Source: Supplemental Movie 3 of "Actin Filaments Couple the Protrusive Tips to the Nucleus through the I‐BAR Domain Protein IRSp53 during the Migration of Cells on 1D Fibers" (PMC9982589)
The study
The authors place human glioblastoma cells (U251) on suspended polystyrene fibres coated with fibronectin, and compare normal cells with cells lacking IRSp53, a protein that bends the plasma membrane and links it to actin, to test its role in spreading, protrusion, force and migration.

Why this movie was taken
It belongs to the protrusion assay. A thick base fibre (about 2 µm, vertical here) holds the cell body, and thinner protrusive fibres cross it at right angles (horizontal here), so that single protrusions can be followed. Top panel: wild type (WT). Bottom panel: CRISPR/Cas9 knockout (IRSp53 KO). Transmitted light at 20×, no fluorescent marker. The assay used 135 and 500 nm protrusive fibres; which one is shown is not stated. The methods give 2 min between images; each panel has its own printed counter (0000 to 55 top, to 56 bottom), with no unit printed. Scale bars 20 µm.

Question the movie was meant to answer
How do protrusions along a thin fibre behave over time in cells with and without IRSp53?

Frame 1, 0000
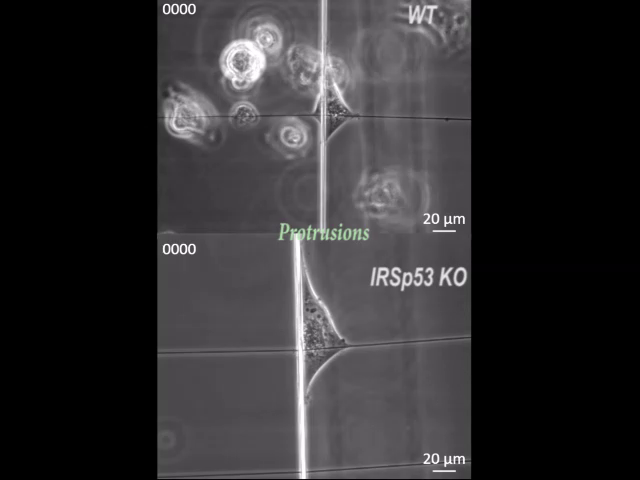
Each glioblastoma cell grips a thick fibronectin-coated base fibre, presumably through integrins, and tests a thinner crossing fibre with a side protrusion. In such cells, actin polymerisation pushes the membrane outward, new adhesions hold the gain, and actomyosin contraction pulls it back, so protrusion length reflects a shifting balance. IRSp53 is known to induce and sense, through its I-BAR domain, the membrane curvature found inside protrusions, and to recruit actin regulators such as VASP, Eps8 and WAVE2 (PMC10711657), working with active Cdc42 and Rac (PMC5220365). The experiment asks whether losing that link changes how protrusions start, lengthen, persist or retract along a fibre.

Both cells have already engaged the crossing fibre, so protrusion onset was missed. The WT cell is compact and straddles the base fibre. On one side a broad cone reaches roughly 20 µm along the thin fibre and a thin sleeve carries the tip to nearly 30 µm; the opposite side has only a short cone. The KO cell is stretched over more than 100 µm of base fibre and sends one triangular protrusion nearly 40 µm out. IRSp53 is therefore not essential for making a protrusion. The smooth concave edges in both suggest membrane and cortex under tension between adhesion sites. Rounded, mostly out-of-focus cells around the WT cell are probably off the fibres. One starting frame cannot separate genotype from cell-to-cell variation.

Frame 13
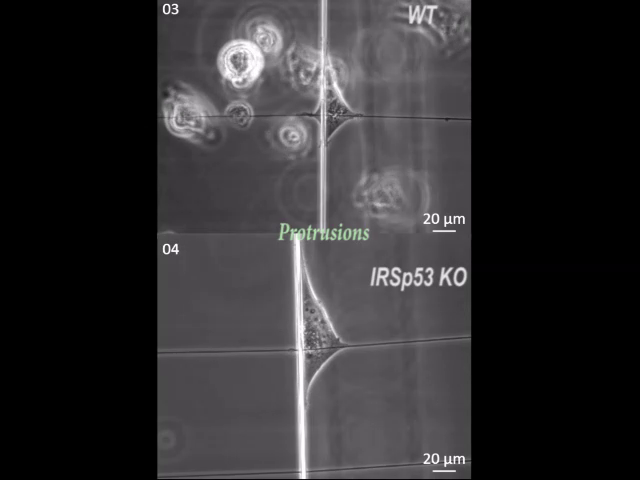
The WT cell is extending along the crossing fibre on both sides of its base fibre. On its shorter side, a thin, dark sleeve of cytoplasm has crept about 10 µm further out, ahead of the broad base. The opposite tip has gained only a few micrometres. Actin polymerisation probably pushes the membrane along the fibre, with new adhesions holding it, while the wide base waits for cortex and cytoplasm to follow. The body hardly moves, so this is local protrusion rather than migration.

The KO cell's main protrusion keeps its length or shortens slightly. The dark nub on its upper edge has slipped about 4 µm back toward the body and that edge has drawn in, as expected if contraction slightly outweighs outward growth there. A slight thickening of the thin fibre just across the base fibre may be a new, very short protrusion.

The contrast fits weaker extension without IRSp53, but the interval is short and the KO protrusion began longer, perhaps nearer its limit.

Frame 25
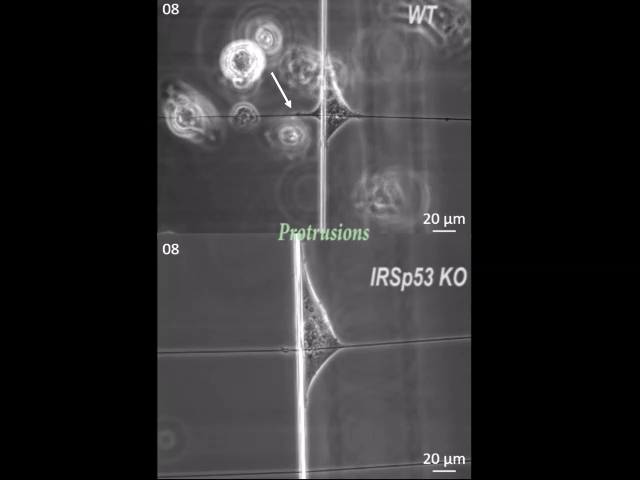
The WT cell keeps lengthening its protrusion on the shorter side, and the base now follows the tip. The thin sleeve near the arrow has gained roughly 4 µm, reaching about 20 µm from the base fibre, while the concave cone behind it has widened and moved outward. Actin-driven growth at the tip is probably being held by adhesions, letting cortex and cytoplasm flow into the base. The opposite tip stays nearly still, so growth is regulated locally.

The KO cell confirms the new protrusion suspected earlier: opposite its main one, a short process with a small bulbous tip has grown from about 5 to nearly 15 µm. The cell can therefore still start a protrusion without IRSp53. Its main protrusion holds its length while its upper edge becomes smoother, consistent with tension pulling it taut.

This reverses the earlier hint of poor KO extension: over this interval the KO process advances about twice as far as the WT sleeve, though it remains shorter and has no broad base yet.

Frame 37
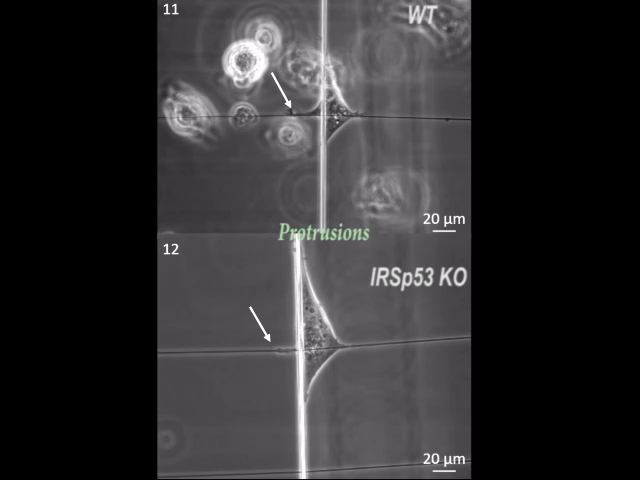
The WT cell extends its marked protrusion first, then remodels the tip in place. The sleeve gains roughly 7 µm early in the interval, reaching just under 30 µm from the base fibre, then nearly stops as a dark tuft a few micrometres tall rises off the fibre at its end. The tip is therefore still active when net advance pauses, probably because actin pushes membrane out sideways as a ruffle or curled flap. In other work on suspended fibres, the leading edges of protrusions coil around the fibre (PMC10497540), and this could be one such turn, though a single focal plane cannot show rotation. The broad cone behind it persists, so the earlier gain is being held.

The KO cell also lengthens its newer protrusion by about 5 µm, to nearly 20 µm. It stays a slender process with a low, elongated swelling near its end, without a comparable tuft or a broad base. Forward extension is broadly similar between the cells here; the clearer difference is now in tip activity and base width, although the KO protrusion is younger.

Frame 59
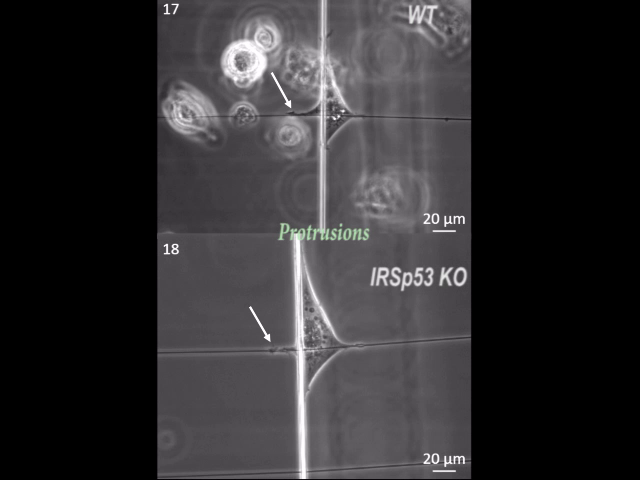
The WT cell has stopped gaining ground but keeps its protrusion tip active. The tip stays just under 30 µm from the base fibre while its tuft flattens, rises again, then leans outward, and the sleeve behind it thickens into the cone. Adhesions probably hold the length while actin-driven membrane repeatedly lifts and folds. Such cycling would fit coiling, but also simple ruffling. Similar small tufts appear where the cell ends on the base fibre, so this activity is not confined to the crossing fibre.

The KO cell extends on both sides. Its newer protrusion gains about 7 µm, to roughly 25 µm, and now carries a small tuft, so the earlier contrast in tip activity weakens: ruffle-like activity does not require IRSp53, although it looks smaller here. Its long-steady main protrusion first raises a nub, then sends a thin process with an elongated swelling roughly 15 µm further, to more than 50 µm from the base fibre. The cell's lower end slips several micrometres toward the body, probably as contraction overcomes adhesion there.

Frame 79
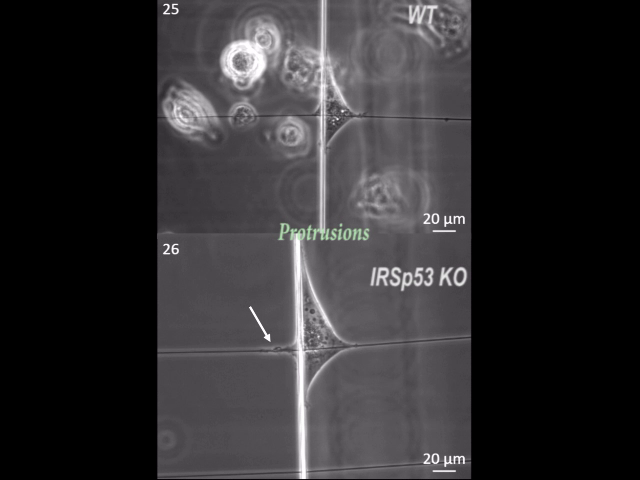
The WT cell now withdraws the protrusion it had been holding. The tip first slips back about 5 µm, then collapses faster, and by clock 23 only a stub of less than 10 µm remains beside the base fibre. The sleeve, tuft and cone are all reeled in, leaving a bare-looking thin fibre. The tip adhesions probably released or slid, letting actomyosin contraction and cortical tension outpace polymerisation; the active tuft had therefore not secured a lasting hold. On the opposite side, the tip slips and then raises a small branched tuft, ending a few micrometres further out. Shared membrane or actin might be redirected there, but the timing alone cannot show that.

The KO cell also retracts one protrusion while it holds the other. On its older side, the thin process peaks at nearly 60 µm from the base fibre at clock 20, then its swelling slides back and the tip loses about 12 µm by clock 26, although the broad cone stays. Across the base fibre, the newer protrusion reaches about 30 µm by clock 20 to 22 and keeps it, while its base begins to broaden into a cone and small flaps flicker along it. The lower end meanwhile regains the ground on the base fibre that it lost earlier. Extension and retraction thus proceed separately at different ends of one cell, which favours local control of adhesion and polymerisation. IRSp53 is not needed to reach the length the WT protrusion attained, nor to widen a base.

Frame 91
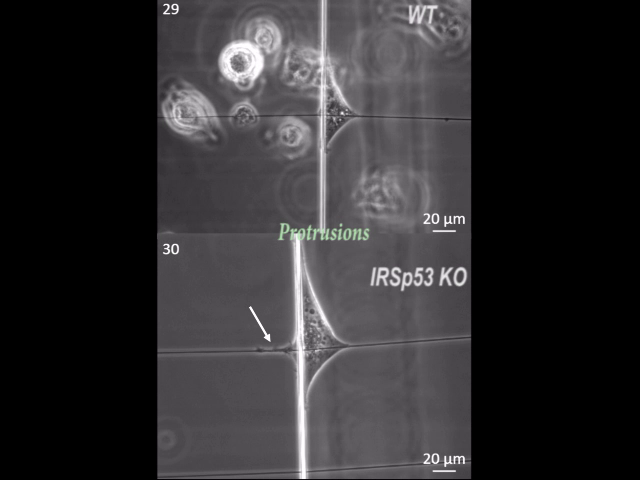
The WT cell finishes reeling in its side protrusion and then loses ground on the other side too. The short stub is nearly flush with the base fibre by clock 29. Opposite it, the small branched tuft has gone by clock 27, and by clock 29 the thin sleeve under it has been lost as well, leaving a plain, pointed cone nearly 10 µm shorter. The gain there was therefore brief, which weakens the idea that material freed by the retraction fed lasting growth. Membrane probably advanced before adhesions could secure it, and tension pulled it back. The cell body keeps its grip on the base fibre, so this is local withdrawal, not detachment.

The KO cell resumes a slow advance of its newer protrusion, which gains a few micrometres to reach about 34 µm. The flap midway along it rises and then flattens, a compact swelling now sits near the tip, and the base forms a clearer small cone, as if cytoplasm and cortex were still filling in behind an advancing tip. On the older side the last of the thin process is drawn in, so that protrusion again ends in a smooth cone about 40 µm out, close to where it began.

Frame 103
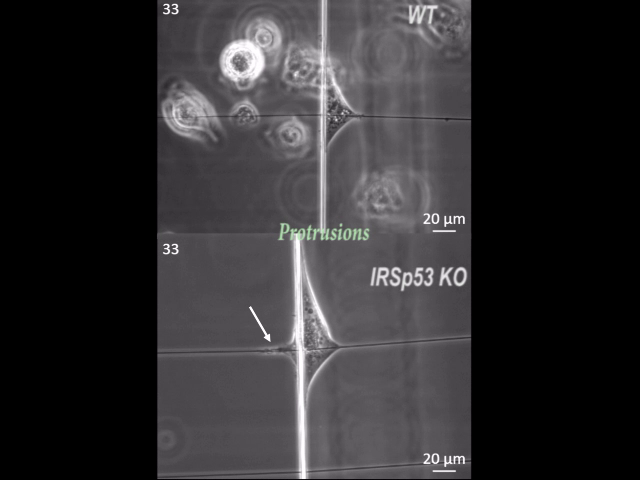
The KO cell shifts its balance across the base fibre. Its older protrusion draws in by roughly 10 µm and the edges above it pull inward, while the newer protrusion thickens at its root: the small cone widens and dark cytoplasm fills further along the crossing fibre. Contraction on the old side could be pushing cytoplasm across, or the old adhesions may simply be slipping as the new side gains hold; the timing fits both. The newer tip keeps its length until about clock 32, then its compact swelling spreads out and slips back a few micrometres. That could be the start of retraction or one more cycle of tip remodelling.

The WT cell grows no replacement for the protrusion it lost. Its body and its edge on the base fibre stay in place; a small tuft at the lower end folds away without the edge giving ground. The remaining cone sprouts another thin sleeve with a small tuft beyond its point, recovering several micrometres. Membrane activity there thus continues, though it is too early to call the gain lasting.

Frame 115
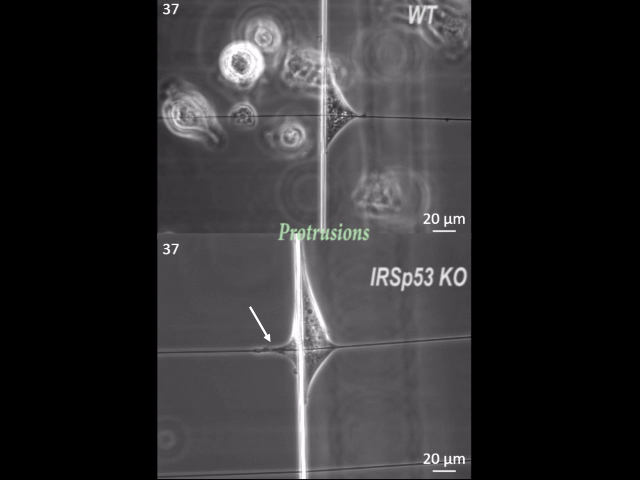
The KO cell resumes extending its newer protrusion, so the slip after clock 32 was a cycle of tip remodelling rather than the start of retraction. The tip advances about 5 µm, mostly by clock 36, to nearly 40 µm from the base fibre, beyond the roughly 30 µm at which the WT protrusion stalled. The root fills into a broader, smoother cone while the older side draws in a few more micrometres. This continued shift fits cytoplasm moving across the base fibre, though contraction pushing it and release of old adhesions remain indistinguishable. In this cell, losing IRSp53 has prevented neither long extension nor a sustained hold.

The WT cell makes smaller gains: its remaining sleeve moves out a couple of micrometres beneath an upright tip tuft, and its lower edge keeps creeping along the base fibre by about a micrometre. Its lost protrusion does not regrow, so renewed spreading remains local. One cell per genotype cannot separate the knockout's effect from individual timing.

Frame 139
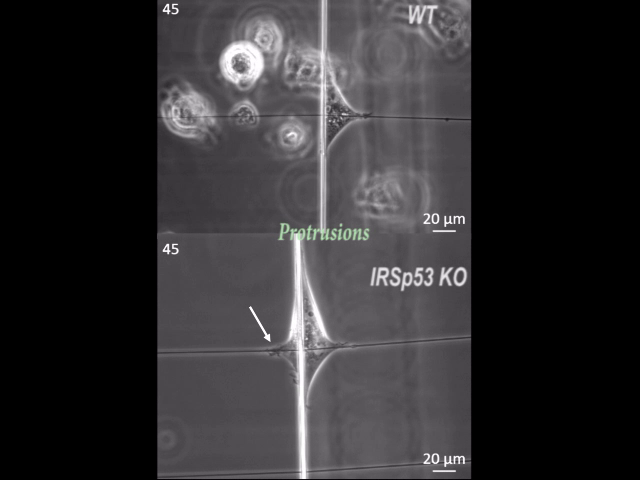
The KO cell reverses its earlier shift: it withdraws the newer protrusion and extends again on the older side. The newer tip holds near 40 µm until about clock 40, then drops by about 6 µm between clocks 40 and 42, pauses, and slips further to roughly 30 µm by clock 45, where a small branched tuft reappears. Tip adhesions probably let go or slid under tension, while the broad root stayed anchored, so only the outer sleeve was lost. The hold I called sustained was therefore temporary. On the older side, a thin process is visible by clock 42 and reaches roughly 15 µm beyond the cone. The two sides may compete for actin or membrane, but independent cycling would look the same. Flaps also flicker along the base fibre nearby, so ruffle-like activity without IRSp53 is widespread.

The WT cell's remaining tip thickens into a knob around clock 41, then advances about 5 µm in total; the lost side stays bare. Both cells thus cycle between extension and retraction; only the KO cell is working on both sides now.

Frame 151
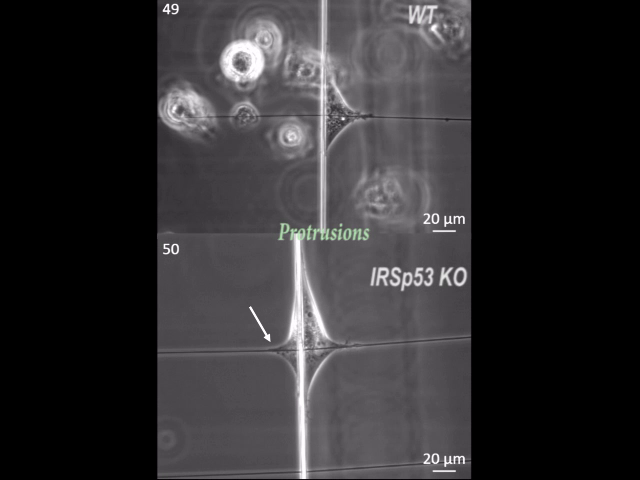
The KO cell exchanges length between its two sides again. It keeps drawing in its newer protrusion, slowly: the tip slips roughly 5 µm further, mostly by clock 48, to about 25 µm from the base fibre. By clock 50 its branched tuft is gone, leaving a smooth, pointed cone, and the flaps on the nearby base fibre have also disappeared, so the cell edge there forms a clean concave arc. Polymerisation has probably quietened on this side, letting cortical tension smooth the membrane between adhesions that still hold the root. The older side meanwhile raises a small tuft partway along its thin process and lengthens by about 8 µm, to just over 50 µm. The lower end also pushes out a branched tuft on the base fibre around clock 48 and still carries a thin extension roughly 10 µm beyond its former edge at clock 50. Loss on one side with growth elsewhere would fit a shared pool of membrane or actin, but local cycles that happen to alternate would look the same.

The WT cell mostly holds its remaining protrusion, its knobbed tip advancing by at most a micrometre or two, and the lost side stays bare.

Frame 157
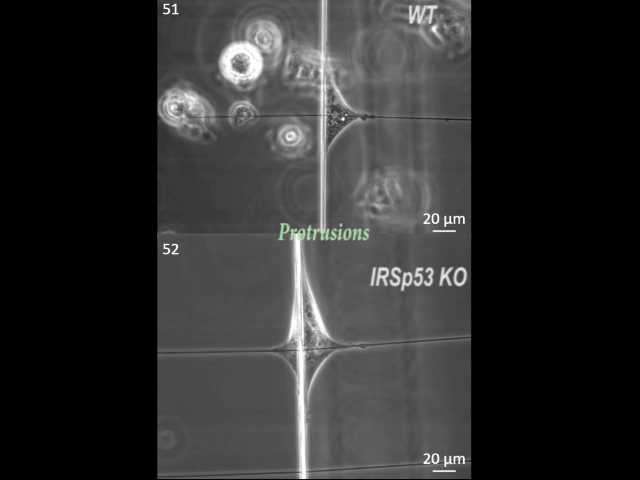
The KO cell remodels and lengthens its older protrusion while its newer one has nearly stopped retracting. On the older side, the small tuft partway along the thin process has gone, and a compact, elongated swelling now sits roughly 12 µm further out, near the end of the process, which has gained a few micrometres to about 55 µm. Membrane and cytoplasm may have moved outward along the fibre, or the tuft may have folded down while a separate swelling formed; the sampling cannot tell these apart. Across the base fibre, the newer protrusion has slipped only two or three micrometres more and is a smooth, pointed cone a little over 20 µm long, so adhesions at its root probably come close to balancing the tension that removed the outer sleeve.

The WT cell also holds its length, but the knobbed sleeve beyond its cone now looks like two beads joined by a thinner stretch. Material is probably being redistributed along the fibre, though local folding or coiling would look similar. Its lost side remains bare.

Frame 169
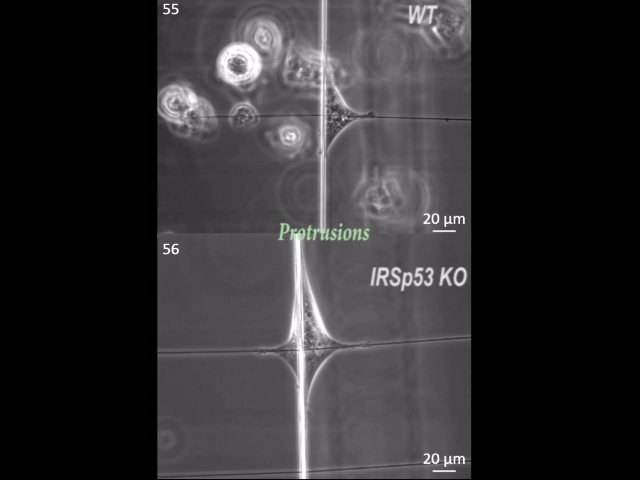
The KO cell restarts its newer protrusion, so the near-balance in the last note was a pause, not a settled state. A small swelling forms at the tip by clock 54. By clock 56 a thin sleeve with a low swelling reaches roughly 10 µm beyond the cone, to nearly 35 µm from the base fibre. Actin polymerisation has probably reactivated at a root whose adhesions survived the earlier retraction, letting the cell re-extend without rebuilding the cone. The older side keeps its reach while its compact swelling briefly becomes a tuft and then flattens along the fibre. Growth here therefore occurs without loss on the other side, so the earlier alternation between the sides is not obligatory.

The WT cell holds its length as the two beads give way to a more continuous sleeve with an upright tip tuft, another turn of tip remodelling. Its lost side stays bare, perhaps because retraction there removed the root as well. Both cells therefore cycle; this KO cell protrudes and re-extends without IRSp53, but one cell per genotype cannot settle differences in rate or persistence.

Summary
Each glioblastoma cell anchors on the base fibre and probes the crossing fibre. Actin polymerisation probably drives a thin sleeve outward, adhesions hold it, cytoplasm fills a cone behind it, and contraction pulls it back; none of these molecules was imaged. The counters advance by about 2 per image, matching the stated 2 min interval, so they probably read minutes. The WT cell extended its arrowed protrusion to just under 30 µm by clock 11, held it with an active tip tuft to about 17, then lost it by 23 to 29. That side stayed bare, while the opposite tip slipped back, then advanced roughly 15 µm between 29 and 55. The KO cell began a new protrusion at about clock 4, lengthened it to about 30 µm by 20 to 26 and nearly 40 µm by 37 to 40, and built a cone. It lost the outer sleeve from about 40 to 52 but kept the cone, then re-extended to nearly 35 µm by 56. Its older side ran through its own cycle: a thin process reached nearly 60 µm at clock 20, was withdrawn by 30, the cone drew in until 37, and a second thin process grew from about 42 to roughly 55 µm by 52.

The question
The movie answers this partly. In both cells, protrusions extend, pause with an active tip, and retract. Without IRSp53, this cell still starts a protrusion (clock 4 to 12), holds or slowly extends it (20 to 40), partly retracts it (40 to 52) and re-extends it (52 to 56); its older side extends, retracts and extends again. The WT protrusion peaks and then collapses fully (11, then 17 to 29). The KO protrusions lasted longer or reached further, so these frames do not show a loss of protrusive ability. With one cell per genotype, different starting shapes and onsets missed for the first WT and older KO protrusions, the movie cannot establish an IRSp53 effect on length, speed or persistence.

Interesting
1. A surviving cone may allow quick regrowth. Three sides that lost a sleeve but kept a cone grew out again (WT remaining side 29 to 55; KO older side 37 to 52; KO newer side 52 to 56), while the WT side that lost its cone stayed bare (29 to 55). A cone is not required for starting, since the KO cell's newer protrusion began without one. Adhesions may persist at the root. Low confidence; image paxillin and actin, and score regrowth against cone survival in many cells.

2. Tip tufts rise and fold while length is steady (WT 11 to 17), and one preceded collapse, so tip activity does not guarantee a hold. The tufts are clear, but whether they are ruffles or coiling is uncertain; coiling of protrusion edges is documented on suspended fibres (PMC10497540). Fast volumetric imaging with a membrane label, with Rac or Cdc42 inhibited, would help.

3. The two sides of the KO cell move in opposite directions for much of the later movie: the older side shortens as the newer lengthens (30 to 37), then the older lengthens as the newer shortens (40 to 52). Both grow together earlier (14 to 20), and the newer grows without loss on the older at the end (52 to 56). A shared pool of membrane or actin, or contraction pushing cytoplasm across, could explain the alternation, but independent cycles would sometimes alternate by chance. The length changes are fairly certain, the cause is not; track cytoplasm, inhibit myosin II or ROCK, and correlate opposite tips over many cells.

